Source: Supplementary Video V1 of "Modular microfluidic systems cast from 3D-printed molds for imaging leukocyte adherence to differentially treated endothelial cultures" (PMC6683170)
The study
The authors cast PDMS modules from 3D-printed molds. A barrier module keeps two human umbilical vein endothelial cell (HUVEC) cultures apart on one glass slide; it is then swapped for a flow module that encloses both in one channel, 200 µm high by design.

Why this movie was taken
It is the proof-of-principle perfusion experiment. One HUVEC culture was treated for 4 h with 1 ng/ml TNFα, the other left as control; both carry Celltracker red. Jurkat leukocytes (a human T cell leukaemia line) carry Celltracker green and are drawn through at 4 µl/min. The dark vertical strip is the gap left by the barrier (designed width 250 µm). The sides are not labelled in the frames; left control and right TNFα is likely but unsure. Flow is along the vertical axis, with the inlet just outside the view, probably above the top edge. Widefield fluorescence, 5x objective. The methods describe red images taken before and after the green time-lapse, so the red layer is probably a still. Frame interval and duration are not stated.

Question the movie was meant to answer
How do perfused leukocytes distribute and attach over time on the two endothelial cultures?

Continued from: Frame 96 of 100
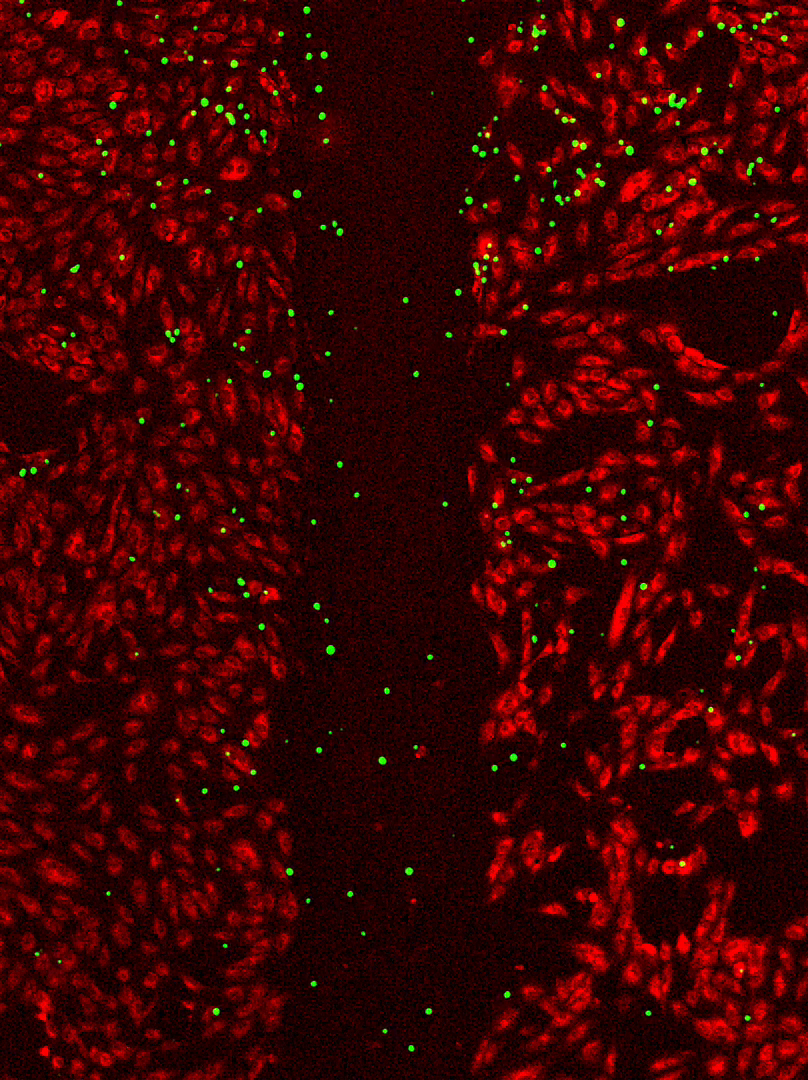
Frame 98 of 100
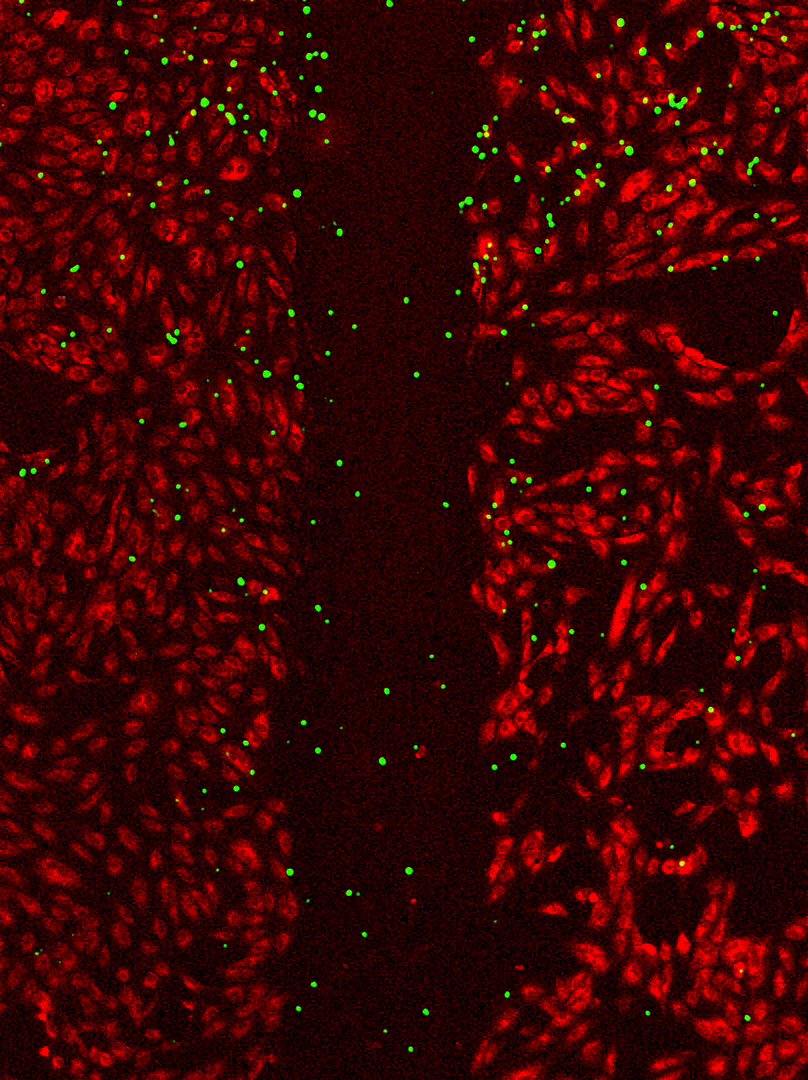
Jurkat turnover on bare glass continues with a small net gain, yet even a large held body can be lost. The clump whose small companion vanished earlier has itself gone by the first step, after staying fixed since frame 80, so size and a period of arrest do not guarantee firm bonds. In the long-held trio near the upper left margin, two members shrink to faint traces beside one bright cell without moving. Focus or display change could produce this, so it should not be read as detachment.

Replacement continues: a newcomer pairs with a held cell higher on that margin and stays for the next step, and a faint object farther along becomes a distinct round cell in the same place, which fits settling into arrest.

On the right culture, the tight inner-edge group thins or dims by one or two, while a new pair appears nearby and a small cell lodges against a large held Jurkat. The left culture loses a cell near its downstream end that had been held for about five frames. Most bound cells stay on both cultures, so a TNFα-specific retention advantage is still not shown.

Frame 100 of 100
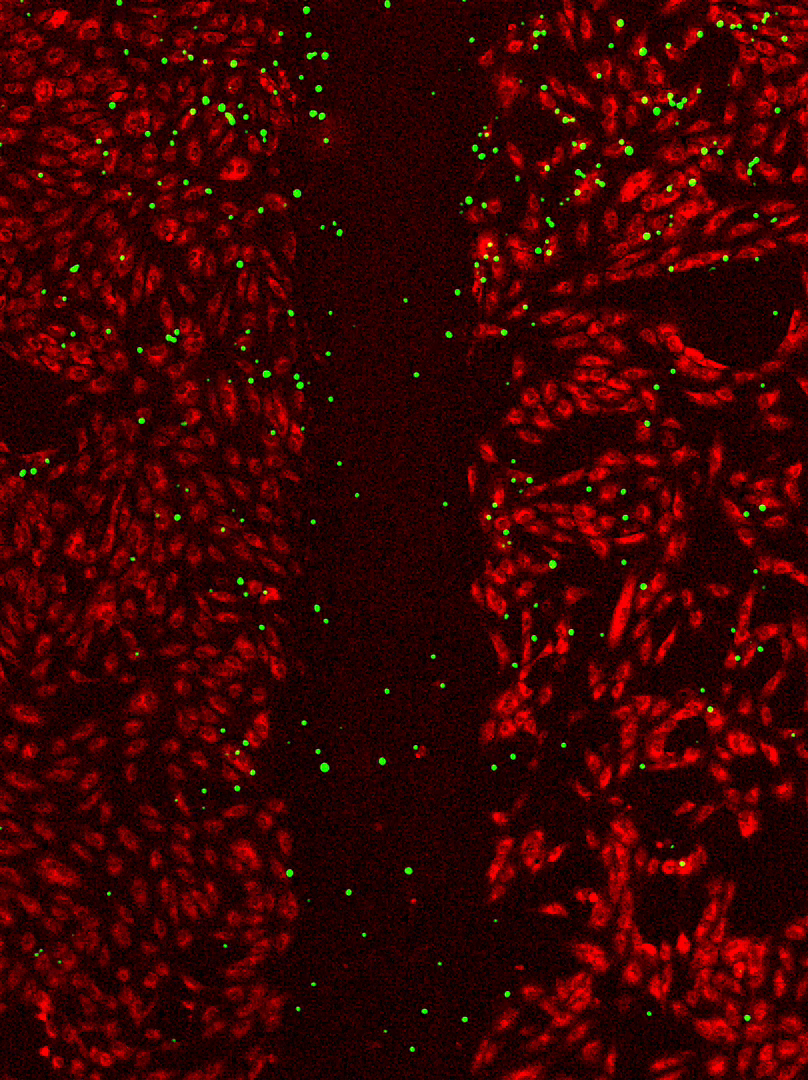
Jurkat exchange ends near balance, with firmly held cells on all three surfaces. On the strip, a large body, possibly a doublet, stops just downstream of a retained cell and stays for the last step. Another strip cell fades almost to nothing in its place. The two faded trio members near the upper left margin brighten again in place, which confirms that their fading was a focus or display change. At the right culture's upper inner edge, a pair is reduced to one cell with a faint remnant, while isolated newcomers appear on both cultures.

Approximate final counts are 130 labelled objects on the right, 105 on the left and 60 on the strip. On the right, Jurkats are concentrated over labelled endothelium rather than its gaps: in the upper third they are nearly three times as dense on it. The left shows no such preference. This is what TNFα-induced VCAM-1 and selectins would produce, provided the right side is the treated one. The strip taken whole approaches the left culture's density, but its cells crowd the margins and its middle has only about three-fifths of it. Settling, non-specific sticking and uneven delivery therefore remain substantial, and with one pair of cultures the movie does not establish specificity.

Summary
Circulating leukocytes stop when endothelial bonds outlast shear. In other work, TNFα raises E-selectin, VCAM-1 and ICAM-1, which slow and hold them [PMC3779083]. Here no Jurkats reached either HUVEC culture through frame 14. By frame 27 some had arrested, with about ten labelled objects over the right culture (likely TNFα), five over the left (likely control) and two or three on the bare strip. Accumulation sped up through frames 40–68, to about 90, 65 and 45. From frame 70, close sampling showed Jurkats stopping, slipping, briefly contacting held neighbours and leaving, especially on the strip. Strip numbers stayed nearly flat around frames 77–88, then rose again; all three surfaces ended near 130, 105 and 60. Focus or display changes made some held cells fade and return (the whole field brightened around frames 69–73), so small gains and losses are uncertain. The endothelial layer is a still, so the movie cannot show whether HUVECs moved or detached. No frame interval is given, so rates are only relative.

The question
Partly answered. Jurkats accumulated on all surfaces, and many arrested for the rest of the movie. Over frames 61–98, established cells left the strip at about 1.2% per frame but either culture at only 0.3–0.4%, with no detectable difference between cultures. Endothelium therefore held Jurkats better than bare surface, but the likely TNFα side did not hold them longer. Its difference lies in where and how many were captured: final density was only about a tenth above the left per total area, but roughly 1.5 times per area of labelled endothelium. In the right culture's upper third, Jurkats were nearly three times as dense on endothelium as in its gaps; the left showed no such preference. This fits extra capture by TNFα-treated endothelium, but side identity, delivery and the single pair of cultures leave it unproven. One body advanced two to four diameters per frame along the left margin and then stayed arrested (frames 65–100), resembling rolling, though rotation cannot be seen.

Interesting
1. Jurkats collect mainly in the upper third of both cultures, while cells in the middle of the strip are spread evenly along the channel (frames 61–100). Capture near the inlet could deplete the stream over endothelium. The pattern is clear, its cause uncertain. Reversing flow or swapping the treated side would separate delivery from endothelial differences; beads would report settling.

2. Strip Jurkats favour its margins, above all beside the left culture, where final density is about three times that in the middle and contacts repeatedly form and break. Deposited matrix, thin unlabelled cell edges, serum protein or a local flow path could explain this; Jurkats do bind fibronectin in other work [PMC4964354]. I am fairly sure of the bias. Fibronectin staining, VLA-4 blockade and bead tracking on cell-free slides would test these.

3. A few held Jurkats moved slowly. One on the strip crept about seven diameters downstream (frames 47–100). On the right culture, one moved about two diameters toward the presumed inlet (frames 19–100) and another about four obliquely downstream (frames 27–100), both from gaps onto endothelial cells; a third shifted two diameters across the flow (frames 77–81). Drag explains the first but not upstream movement. Primary human T cells crawl upstream on TNFα-treated HUVECs through LFA-1 and ICAM-1 [PMC6527389], so crawling is possible, but with so few cells my confidence is low. Faster, higher-magnification tracking with LFA-1 or ICAM-1 blockade would test it.

